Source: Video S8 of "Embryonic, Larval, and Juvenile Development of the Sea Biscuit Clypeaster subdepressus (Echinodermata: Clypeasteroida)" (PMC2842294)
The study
The authors obtained gametes from adult sea biscuits collected in Brazil, raised the embryos and larvae in the laboratory through metamorphosis, and documented the anatomy and behaviour of embryos, larvae and juveniles.

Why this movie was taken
It is part of the description of juveniles after metamorphosis. It films a live, untreated juvenile at the feeding stage; the caption names the lantern of Aristotle (the jaw apparatus, five groups of ossicles each with one tooth), the peristome (the membrane around the mouth) and the esophagus. Juveniles also carry spines and podia (tube feet). No stain or fluorescent marker is mentioned, so colours are those of the animal and the lighting. Videos in the study were taken with a camera on a stereomicroscope or a compound microscope; the first frame has a black background and the last a bright one, so the file probably joins different shots. The view in each shot, frame interval, playback speed and scale are not given.

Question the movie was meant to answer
What, if anything, do the lantern, the peristome and the esophagus do in a living juvenile at this stage?

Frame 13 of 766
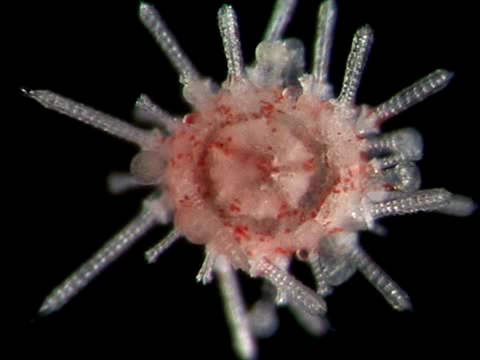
This juvenile sea biscuit has finished metamorphosis and must now feed with its own jaws, and we appear to be looking at its oral side. The mouth opens at the centre of the peristome, a flexible membrane that joins the test to the lantern of Aristotle. In regular echinoids, protractor and retractor muscles push the lantern out and pull it back; adult clypeasteroid lanterns are flattened and do not protrude, with near-horizontal teeth that crush, and in an adult sand dollar the pharynx runs up the lantern's middle and continues as the esophagus (PMC13564506). So in this animal we should look for opening, closing or tilting rather than a plunge outward. The movie asks whether this machinery already works in so young an animal.

Here pale wedges converge on the centre, probably lantern ossicles seen through translucent tissue. A dark, pigmented spot lies where they meet, flanked by bright points about an eighth of the peristome's width apart, which may be tooth tips or lips of the peristome; the mouth may therefore be slightly open. A darker, circular margin around the wedges is probably the edge of the peristome. Pigment cells, likely carrying naphthoquinones such as echinochrome as in other echinoids, are scattered through the body wall and peristome. Around the rim stand spines of porous calcite stereom, with round-tipped podia between them. One frame cannot show whether the mouth is moving, and no food is evident.

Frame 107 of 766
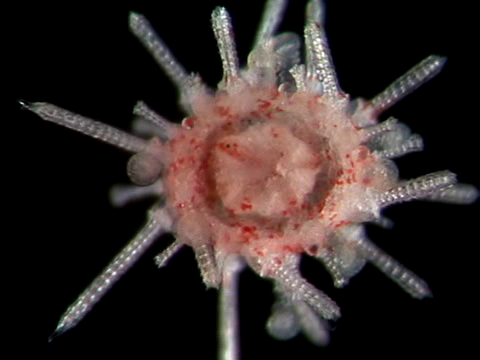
The juvenile closes its mouth. The dark, pigmented opening at the centre of the peristome first rounds up, with the bright points beside it moving slightly apart, to about a seventh of the peristome's width. It then shrinks steadily from about mid-interval until it is gone, while the bright points draw together to half that spacing and form a small star. Nearby pigment cells stay sharp, so a focus change does not explain it. Lantern muscles may be closing the jaws, the peristome's own tissue may be tightening over them, or both; the bright points may be tooth tips or lips, so this is a mouth closure but not a demonstrated bite, and no food enters.

Around it the pigmented grooves fade and the pale wedges become a lobed mass with a scalloped edge, so the wedges I called ossicles may be partly folds of peristome. The appendages move too. One long spine swings sideways early and holds its new angle, while a short spine at the opposite margin sweeps outward later, which suits muscles at separate ball-and-socket bases, with catch connective tissue able to hold a pose. Podia beside them shift. Late in the interval the whole body also turns by four or five degrees.

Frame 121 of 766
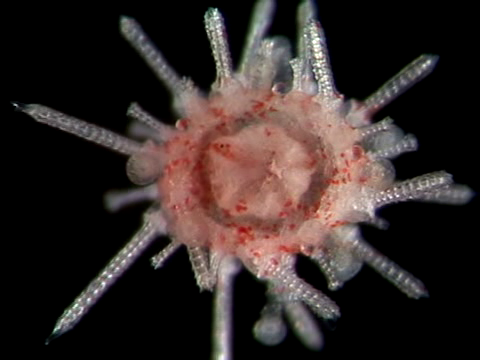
The feeding apparatus makes a small adjustment rather than a full bite. At the mouth, the pale tissue draws into a sharper star, with bright points standing out early and then persisting, while creases radiate from it across the lobed mass. The peristomial rim and nearby pigment cells barely change relative to one another, so whole-body tilt is a weaker explanation than local movement. Lantern muscles are probably pressing the tooth tips toward the mouth, or the peristome is puckering around them; a slight focus change could also sharpen the points. The teeth do not visibly part, and esophageal movement cannot be seen.

A podium at the margin behaves more clearly: its rounded end near the body gives way to a longer, translucent column beside a spine, which then holds. Fluid pressure from its ampulla probably extends it, though bending could contribute. Most large spines keep their angles, so podia can act without a general spine response.

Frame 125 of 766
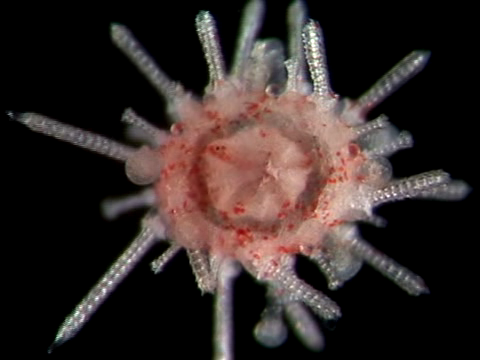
The juvenile now turns its whole body by a couple of degrees, while its jaws add nothing new. Spines around most of the rim sweep the same way round, and the peristome and its pigment cells go with them, so this is whole-body rotation rather than separate spine swings. Movement is largest on one side and almost nil at the opposite margin, where spines and a knob-ended podium hold their places, as if the body pivots there.

One podium does not follow: its rounded disc stays almost still while the adjacent spine carries past, so the disc comes to overlap the spine's base. It may be gripping a surface by adhesive secretions, as echinoid podia do, or bending on its own muscles. Pulling podia or pushing spine tips could drive the turn, but a water current cannot be excluded.

The star-shaped mouth creases and bright points persist without parting, so there is still no bite.

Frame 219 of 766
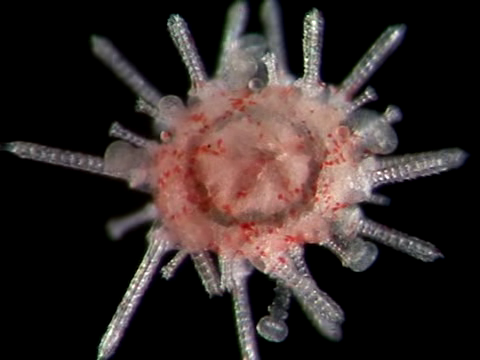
The juvenile opens its mouth again while its body turns. The bright points beside the mouth move apart, from less than a tenth to about a sixth of the peristome's width, and a dark, pigmented gap widens between the pale wedges. The gap is largest around the middle of the interval and is shrinking by the end, though the points are still apart. A brief blur comes before this, but the parting continues through frames where pigment cells are sharp. Lantern muscles may be spreading the jaws, or the peristome may be pulling its lips back; whether the points are tooth tips is not resolved, and no food is seen.

The mouth also shifts off-centre, by about an eighth of the peristome's width relative to the body-wall pigment cells, and the dark margin fades on the side it approaches. Swinging or tilting jaws would do this, although body tilt, with parts at different depths, could contribute.

The turn itself continues in the same direction by about eight degrees, faster at the start and then slow and steady. Several podia reach out, probably as their ampullae drive fluid into them. One shows a ringed stalk and a broad disc that stays nearly in place while neighbouring spines sweep past; another disc slides along a spine base, so it is not anchored. One spine briefly parts from its neighbour and returns, a separate muscular movement.

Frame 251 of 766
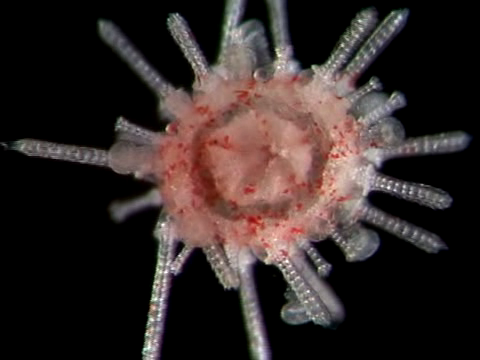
The juvenile partly closes its mouth and works its spines one by one. The bright points beside the mouth draw together, from about a sixth to a tenth of the peristome's width, leaving a small dark spot rather than a full seal. The mouth also comes about half way back toward its earlier place relative to the body-wall pigment cells, and the dark peristomial margin reappears where it had faded. Because this is measured against the body wall, whole-body rotation does not explain it; lantern or peristomial muscles are likelier, though slight tilt remains possible. Together with the opening just before, this makes one cycle of opening and narrowing, without food.

One long spine swings about twenty degrees, mostly early in the interval, then slows. A spine on the far side peels away from the neighbour it overlapped, and a third swings later toward the spine beside it. They swing in opposite senses around the rim, so muscles at individual spine bases are the likely cause. The body's own turn dies away, and in the last few frames it reverses by about two degrees.

The ringed podium's disc moves toward the body as a spine crosses in front of it. Its retractor muscles are probably shortening it, though the spine hides the stalk; this weakens my suggestion that it was gripping.

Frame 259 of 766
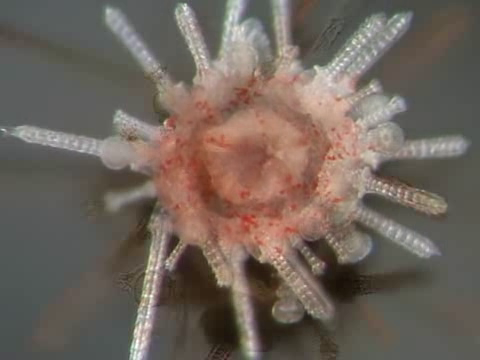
The juvenile turns its whole body by about two degrees, now in the opposite direction to its long earlier turn. Spines around most of the rim sweep the same way, mostly early in the interval, and the pigment cells move with them. Podia or spines pushing on a surface could drive this, though a current could too. Beside one long spine, a podium's rounded disc moves outward along the shaft and stands out more clearly. Its ampulla is probably pushing fluid into it, although focus may add to the effect.

No jaw movement can be read here. The dark patch that grows beside the mouth appears just as this shot dissolves into the next, along with faint, unattached spines and shadows, so it is probably part of the incoming image and not a gape. Pigment cells on the peristome keep their spacing, and the creases and bright points fade without separating. This first shot therefore ends with active spines and podia and with a mouth that has closed, opened and narrowed again, but with no food taken and no visible movement of the esophagus.

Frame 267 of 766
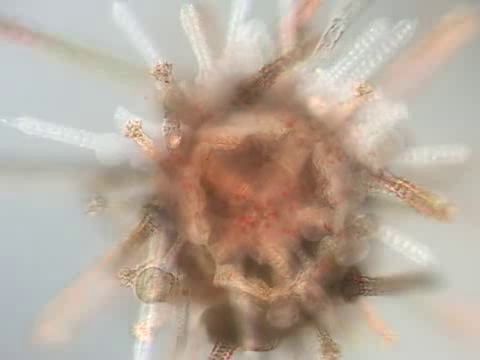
The juvenile makes no jaw movement that can be read here, because one shot is still dissolving into another. The apparent enlargement of the dark central area and the squaring of the peristomial rim come from two superimposed views. The outgoing animal's spines turn another degree or two in the same direction, continuing its slow whole-body rotation.

The incoming view, probably lit from below, shows deeper anatomy. Pale, grainy bars form an angular frame around a darker interior, with gaps between them. They may be lantern ossicles, though skeletal plates around the peristome are also possible. Pigment cells cluster near the centre of this frame, probably in the overlying peristome. Around it, short spines end in crown-like tips of open stereom, and a podium shows its disc as a clear circle. The new shot supports my reading of the darkening mouth as incoming image, not a gape. Neither the teeth nor the esophagus can yet be separated from the overlap.

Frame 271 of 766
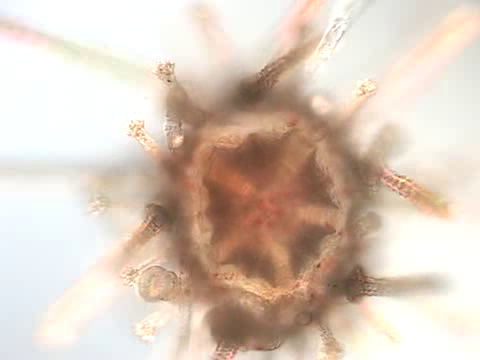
The juvenile shows no clear jaw stroke, but with the outgoing shot gone its five-part feeding apparatus can be seen. Five pale bands radiate from the centre, alternating with five dark wedges, inside a grainy rim that is probably the test skeleton around the peristome; this rim, not lantern ossicles, is likely what I called an angular frame of bars.

The wedges could be the lantern's pyramids, dense calcite that blocks transmitted light; the wedges around the mouth in the surface-lit shot were pale, as scattering calcite would be. If so, the bands, at least one finely cross-striped, may be the tissue that joins neighbouring pyramids: interpyramidal muscle in regular echinoids, but described as a collagenous interpyramidal ligament in a sand dollar (PMC13564506). The reverse reading, ossicles as bands and gaps as wedges, remains possible.

The rim and nearby spine tips shift only slightly, mostly together, which suits small body drift. Pigment cells cluster at the centre, in the peristome or the lining of the mouth. Individual teeth and the esophagus still cannot be distinguished.

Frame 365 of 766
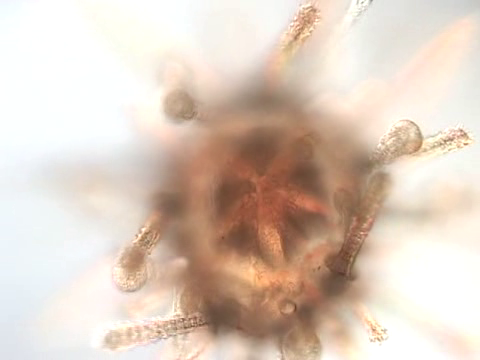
The juvenile works the soft tissue of its mouth, and then swings a spine and moves its podia. In the first two-thirds of the interval the scattered pigment cells at the centre gather into one mass, a curved pale fold forms around it, and the fold sweeps across and narrows to a short pale plug that then fades. The skeletal rim beside it stays sharp throughout, so refocusing is a weak explanation. Lips of the peristome, or the pharynx just inside the mouth, are probably contracting; I cannot tell which, and the esophagus beyond is not identifiable.

The focus then changes abruptly: the rim blurs as the bands sharpen and meet in a narrow star. The meeting point lies off-centre within the rim, perhaps by lantern movement, but body tilt or the new depth could do this. Cross-stripes on the lowest band are sharpest just as focus changes and give way to a granular texture, so stripes and grain lie at different depths.

The spine beside the jaws stays nearly still at first, then quickly sweeps more than fifty degrees. Its neighbours do not make that turn, so muscles at its own base probably drive it. Nearby, a podium that began as a blurred knob stands out as a ringed stalk whose end then rounds up, probably through ampullar pressure and its retractor muscles; focus exaggerates the change.

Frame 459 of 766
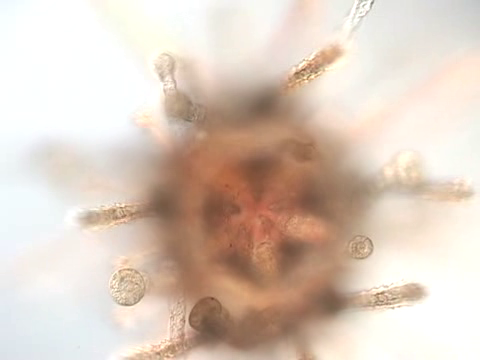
The juvenile swings several spines the same way round while its lantern appears to shift and change shape. The spine beside the jaws sweeps steadily through more than fifty degrees, and others turn by smaller amounts. The five bands barely rotate, so muscles at the spine bases, not whole-body turning, must do most of this; one spine tips the opposite way, so they are not locked together.

The bands' meeting point moves back toward the middle of the rim, farther than body drift alone seems to carry it. Two bands broaden, mostly midway, and their cross-stripes sharpen before blurring. If they are interpyramidal muscles, the pyramids may be separating as those fibres lengthen, but changing depth could also widen them. The small star becomes a broader central area, possibly pharynx or esophagus wall, without a demonstrated bite or swallow.

One podium emerges as a ringed, knobbed stalk, while two others turn their discs face-on, probably by bending as ampullar pressure supports them.

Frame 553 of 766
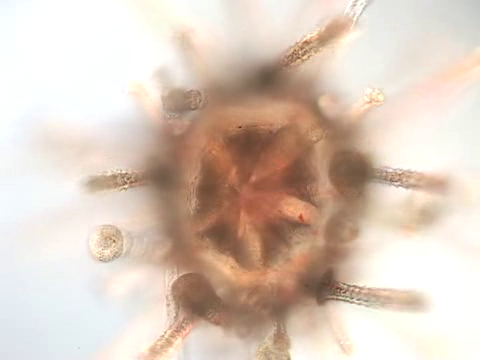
The juvenile draws in several podia while its lantern shows no bite. One podium beside the jaws holds its knobbed end out past the margin, then late in the interval pulls it rapidly back until it is a dark, rounded mass against the body. A ringed podium farther round shortens gradually to a stump, and another bends so that its disc swings across on a visible stalk. Longitudinal stalk muscles probably do this, with fluid returning to the ampullae; focus may exaggerate the shortening.

The central star narrows and blurs early, fine creases then radiate from the mouth for a short time, and the five wedges and the skeletal rim sharpen last. The peristome may be puckering, but the changing depth probably explains most of the jaw's new shape. The bands' meeting point shifts late, but the rim and spine bases travel mostly with it, which suits body drift better than a jaw stroke. Two bands look granular for much of the interval, yet faint cross-stripes return on one of them once the rim is in focus. The grain may therefore belong to tissue at another level, and it does not count against muscle or ligament between the pyramids. The esophagus remains indistinguishable.

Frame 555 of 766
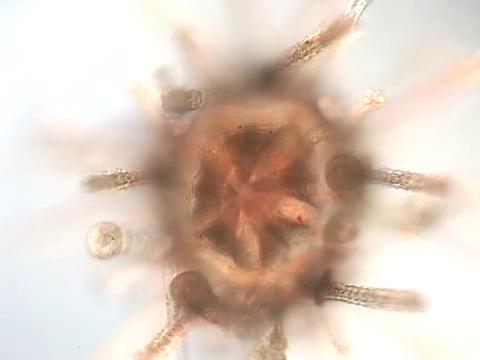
The juvenile continues to draw in its podia over this very short interval, while its lantern stays essentially still. The rounded podium beside the jaws creeps a little farther toward the rim, and the one at the lower margin also shifts slightly. The spine bases and five wedges barely move, so this is the podia's own activity, probably the tail of the retraction already under way, with stalk muscles still shortening. On the extended podium, the disc changes from evenly grainy to showing a small off-centre ring; its muscles may be dimpling the disc face, though a slight tilt or focus change would look the same.

The bands still meet at one point, and the pigment spot on the broadest band shifts inward only marginally, too little to call a jaw stroke. No teeth part, and the esophagus cannot be distinguished. Podia can therefore move while the lantern rests.

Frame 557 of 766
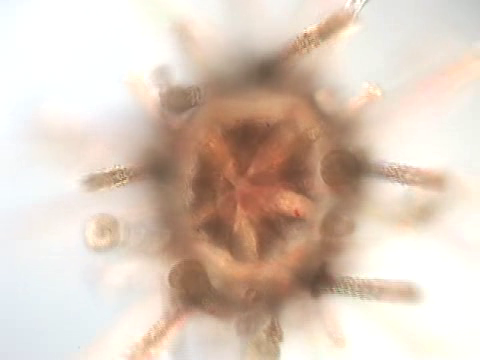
The juvenile's whole body gives a small, abrupt jerk, and the lantern is carried with it rather than biting. The skeletal rim, the meeting point of the jaw bands and the pigment spot on the broadest band all shift the same way by almost the same amount. Other parts differ: a disc on one flank travels somewhat farther, the rounded podium beside the jaws less, and a spine end on the opposite flank less than half as far. That spread suits a slight body tilt, with parts at different depths moving by different amounts. Muscles at the spine bases may be levering the body against a surface, although a pulling podium or an outside disturbance could also do it.

The bands still meet at one point, and neither it nor the pigment spot moves relative to the rim by more than a small fraction of the jerk, so no jaw stroke is shown. The small ring on the extended podium's disc fades again, making tilt or focus a better explanation than the muscular dimpling I suggested. The teeth and esophagus remain indistinguishable.

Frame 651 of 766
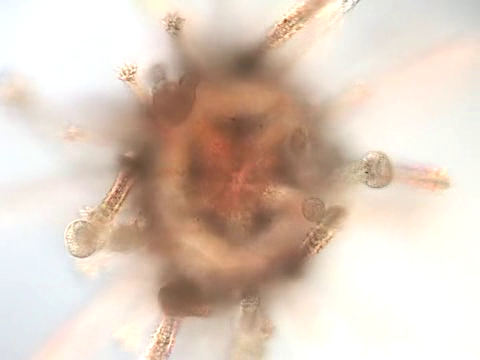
The juvenile finishes its jerk, then extends podia, swings spines and turns its body. The jerk goes on for the first few frames and carries body and jaws nearly twice as far again, and only later do the slower movements follow. The podium retracted against the rim earlier re-extends steadily, its disc travelling out on a translucent stalk along a spine, probably as its ampulla refills it. Two spines on opposite sides swing roughly fifty degrees the same way round, one mostly early and the other over the first half, while the jaw bands scarcely rotate; muscles at their bases probably drive this.

The bands' meeting point sharpens into a star. In the second half, small pigmented lobes gather there into a ring around a tiny pit, which persists for some time and then closes to a point. These may be lips of the peristome moving at the mouth, although changing depth could bring them into view. The star lies off-centre, then returns late. As it returns, opposite margins move in opposite directions, showing whole-body rotation, and the rim covers the broad band's pigment spot, suggesting tilt. Lantern muscles may contribute, but no separate stroke or bite is established. The final blurring coincides with crown-tipped spines sharpening, so focal depth changed.

A small podium disc swings inward over the rim, possibly a buccal podium. Esophageal movement remains undetectable.

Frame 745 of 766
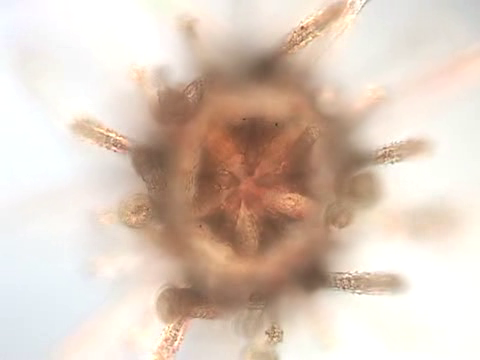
The juvenile works its spines and draws in podia while its jaws come into clearer view without a demonstrated bite. Two spines on opposite sides swing the same way round: the one beside the jaws turns about fifty degrees, mostly early, and the other roughly eighty degrees, mostly midway. A third later tips the opposite way. The jaw bands barely rotate, so muscles at each spine base are the likely drivers. The large podium that had re-extended reaches out briefly, then withdraws toward the rim as a darker disc, probably by stalk-muscle shortening. The small podium moves back outward from over the rim.

Fine creases radiate from the mouth in the second half, then give way to a smooth star. The peristome may be puckering and relaxing over the lantern, but the creases appear just as the skeletal rim loses focus, so a changing depth could reveal the same sequence. The rim uncovers the broad band again, suggesting reversed tilt, although lantern movement could contribute. Two bands look grainy at this level; that may be the tissue overlying them and does not decide what the bands are. No esophageal movement is identifiable.

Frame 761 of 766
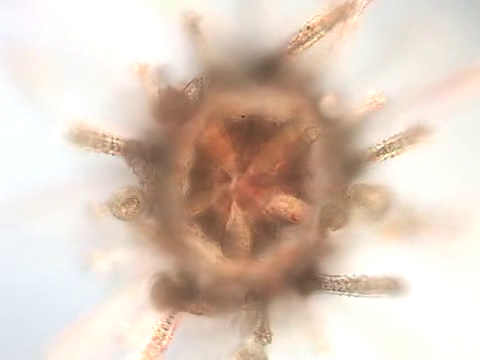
The juvenile tilts and turns its body by a few degrees, carrying the lantern with it; the jaws still do not bite. The upper margin stays almost still while the lower spine bases shift sideways, and podia on opposite flanks move in opposite senses. The spines on those two flanks meanwhile swing gradually against this turn, by roughly ten degrees, so muscles at their bases are acting, perhaps pushing the body round.

The bands' meeting point travels steadily off-centre, farther than their outer ends. A tilting lantern could do this, but body tilt with parts at different depths would look similar. Wrinkles over one wedge fade as the central star sharpens, through peristome relaxation or a change of focus. The broad band's pigment spot emerges fully, continuing the tilt suggested earlier.

One podium lengthens outward against the body's shift, probably as its ampulla fills it. Spines and podia are clearly working here; any lantern or peristome movement in this interval cannot be separated from tilt and focus, and no esophageal movement is identifiable.

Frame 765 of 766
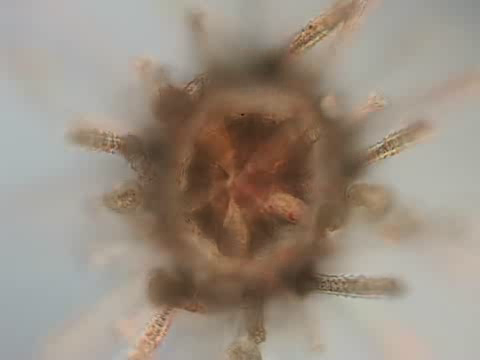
The juvenile keeps turning slowly while one podium changes posture, and its mouth stays closed. Spine bases and podia on the lower margin shift one way and the upper spine very slightly the other, which fits about a degree or two more of the whole-body rotation already under way. The bands' meeting point and the broad band's pigment spot move by similar small amounts, so the lantern is probably being carried along.

On one flank, a podium that showed its disc face-on, as concentric rings, abruptly becomes an elongated knob pointing outward. Stalk muscles have probably bent it so that the disc is seen from the side, perhaps with some ampullar extension, though its outline is coarse as the picture fades out. The dimming itself is that fade-out, not pigment change.

The movie thus ends with working spines and podia. Its clearest feeding-apparatus activity came earlier, when the mouth closed, reopened and narrowed in the first shot and its soft tissue folded early in the second. No food intake, bite on food or identified esophageal contraction was seen.

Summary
This juvenile feeds and moves with separate effectors. Muscles at each base tilt the spines, ampullar pressure and stalk muscles extend and retract the podia, and a five-part lantern sits beneath the flexible, pigmented peristome. The mechanisms are known from other echinoids; the movie shows only the motions.

In the first, surface-lit shot (to about frame 259), the mouth closes and reopens. A dark opening shrinks to nothing by about frame 91, with the bright points beside it drawing together. They part again from about 145, to about a sixth of the peristome's width near 205, and draw together to about a tenth by 247. The body turns about fifteen degrees by 219, fastest near 91 to 133, and turns back slightly from about 247. The mouth shifts off-centre by 205 and comes about half way back by 247, as individual spines swing.

In the second, transmitted-light shot (clear from 271), five bands alternate with dark wedges. The pigmented tissue at the centre folds and narrows between 271 and 331. The bands' meeting point lies off-centre by 365 and returns by 459. Podia retract by 553, the lantern rests from 553 to 555, and a body jerk carries it from 555 to about 561. Spine swings and podial movements continue to 745, then the body tilts and turns to 765.

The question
The movie answers this partly. The mouth at the centre of the peristome opens and closes at this stage (13 to 91, 145 to 247). The surroundings stay sharp through the closure and most of the reopening, and the mouth also shifts relative to the body wall, so body rotation and focus do not explain it. Whether the parting points are tooth tips or lips of the peristome is not resolved, so the lantern's own share is probable rather than shown. Adult clypeasteroid lanterns do not protrude (PMC13564506), so the lack of a plunging stroke is no sign of inactivity. In the second shot, the tissue in the mouth rearranges while the skeletal rim stays in focus (271 to 331), probably by contraction of the peristome's lips or the pharynx. Later jaw shifts (365 to 459, 651, 761) are mixed with body tilt and focus. I saw no food taken. I could not identify the esophagus itself, so its activity is unanswered, not shown to be absent. A companion movie from the same study (Video S10) is captioned as a feeding juvenile handling a sand grain with podia and peristome, which fits a working peristome.

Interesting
The empty mouth opens and closes with no grain in view. This could be exploratory or rhythmic activity, or a response to handling. I am confident of the movement, not of its purpose; filming longer at a known frame rate, with and without food, would test it.

Spines on opposite sides swing the same way round while the jaw bands scarcely rotate (557 to 651, 651 to 745). This could be a coordinated pattern for turning or righting the body, though chance is possible. I am confident of the swings but not of the coordination. Tracking all spines in a free and a tethered juvenile, with and without contact with a surface, would test it.

One small podium disc swings in over the peristomial rim (651). That it is a buccal podium that senses food is a guess; local food extracts, with podia filmed from the side, could test it.

One band looks cross-striped at 341 to 349 and 405 to 421, faintly so near 550, and granular in between, following the focus. The stripes and grain therefore probably lie at different depths, perhaps muscle or ligament between pyramids beneath overlying tissue. In a sand dollar this joint is described as collagenous ligament (PMC13564506). Polarised light for calcite, phalloidin for muscle, and a focal series would separate them.

